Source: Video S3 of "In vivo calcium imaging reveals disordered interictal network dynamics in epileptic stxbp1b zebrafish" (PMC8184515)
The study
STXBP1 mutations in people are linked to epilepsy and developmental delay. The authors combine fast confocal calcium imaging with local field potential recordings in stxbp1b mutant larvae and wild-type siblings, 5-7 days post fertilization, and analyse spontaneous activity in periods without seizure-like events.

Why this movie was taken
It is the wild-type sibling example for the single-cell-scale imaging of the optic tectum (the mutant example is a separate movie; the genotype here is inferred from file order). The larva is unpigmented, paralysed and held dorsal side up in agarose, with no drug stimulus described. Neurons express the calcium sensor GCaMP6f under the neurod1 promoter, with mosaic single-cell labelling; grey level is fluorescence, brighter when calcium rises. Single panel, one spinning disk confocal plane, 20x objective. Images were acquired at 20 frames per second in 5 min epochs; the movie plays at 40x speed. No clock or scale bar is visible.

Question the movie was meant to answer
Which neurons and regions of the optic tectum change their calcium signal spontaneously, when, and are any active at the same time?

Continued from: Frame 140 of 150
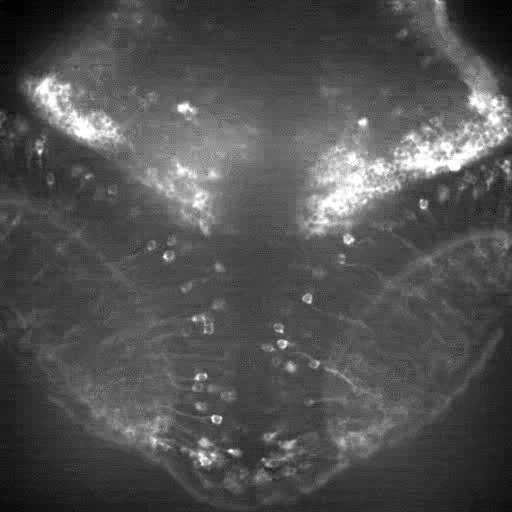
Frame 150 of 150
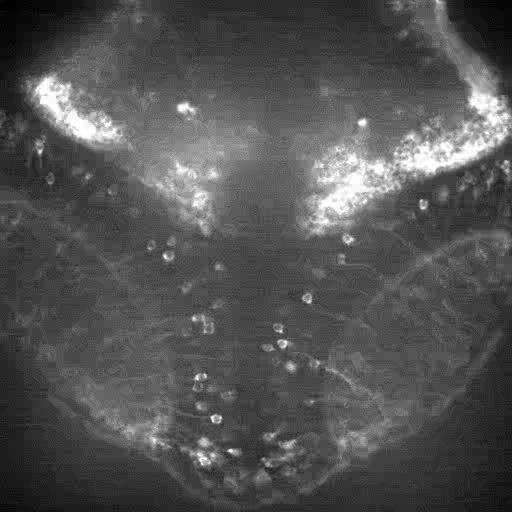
The persistently active soma at the tectal edge of the brighter arm switches off. Its calcium falls in two steps from its plateau to rest between frames 140 and 143, about 6 s, flickers up once in the next frame, and then stays low while its neighbours are unchanged. This probably marks the end of one cell's sustained firing, about 30 s after it began to climb.

A tectal soma then fires alone. In the faint group at the end of the tectum farthest from the cerebellum, one cell brightens by about a quarter in frame 144 and by more than half in frame 145, and is nearly back to rest 2 s later. It is the same soma that flashed in frame 36, and no labelled neighbour follows it.

The granule layer has a small shared rise in frame 147, of about 3-4% on both sides, with the soma between the brighter arm's groups firing again. In the last frame the lateral part of the dimmer arm gains about 4% and the far lateral end of the brighter arm about 7%, and one medial cell of the brighter arm has been filling over the last few frames. This looks like the start of another shared event, but the movie ends before any decay.

The bright tectal somata and both neuropils otherwise stay steady.

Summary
Neurod1-expressing neurons report firing as GCaMP6f brightening: spikes admit calcium, which pumps and exchangers then clear. The movie samples two tectal lobes and a dense V that is probably the cerebellar granule layer, where mossy fibres, as known from other work, excite granule cells. The granule layer rises on both sides together many times. The largest shared rises peak near 80, 150, 164-168, 176, 260 and 276 s, at about 3-10% in the lateral parts of both arms. Weaker ones come near 2, 8, 92-104, 194-212, 228, 250-254 and 292 s, and one in the last frame has no visible decay. Most are over within one displayed frame, about 2 s, and they tend to come in clusters.

The tectum is sparsely active rather than silent. Two neuropil patches in the lobe beside the dimmer arm flash in turn near 60 and 62 s, and a periventricular soma of that lobe peaks near 64 s. One soma near the dimmer arm bursts repeatedly between about 170 and 212 s. One at the front end of the tectum fires near 70 and 288 s. A soma just in front of the brighter arm and a neuropil spot in that lobe rise with some of the granule events.

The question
The movie answers this largely by example. Regions: the granule layer, outside the tectum proper, brightens on both sides at once, most clearly in frames 41, 76, 83-85, 89, 130-131 and 139. In the tectum, the clearest event is the neuropil pair of frames 31 and 32 with the soma of frame 33. Isolated somata fire in frames 36, 86-87, 91, 95, 98-105 and 144-145. Active at the same time: the soma and neuropil spot beside the brighter arm join the granule layer in frames 41, 75-76 and 139, but not in 83-85, 89 or 131. Most labelled tectal somata never change, and no large labelled assembly fires. Mosaic labelling, one focal plane and one image every 2 s mean that other activity could be missed, and the original 20 Hz traces are needed for order and amplitude. Changes in overall image brightness and compression affect single frames, but steady bright somata do not show these events.

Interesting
1. The neuropil flashes in two neighbouring patches, 2 s apart, and a soma in the same lobe peaks just after. This may be a retinal or intrinsic volley stepping along the visual map. Confidence is high that the flashes are real, since similar ones occur in a whole-brain movie of the same study, and low for the cause. Full-rate traces, recordings in darkness and recordings after eye removal would test it.

2. Shared granule events engage different cells. An edge cell of the brighter arm fires in frames 11, 41, 47 and 76, while a soma between that arm's groups fires in most events from frame 83 on. Different mossy fibre groups may dominate at different times. Confidence is moderate for the pattern and low for the source. Motion-corrected single-cell traces, with motor nerve recording to look for fictive swimming, would test it.

3. Two cells hold calcium up for many seconds, apart from the layer-wide events: the small soma behind the dimmer arm, in repeated plateaus, and a soma at the tectal edge of the brighter arm, for about 30 s near the end. They may fire tonically. Confidence is moderate, because a focal shift is unlikely with steady neighbours. Electrophysiology from such cells would test it.

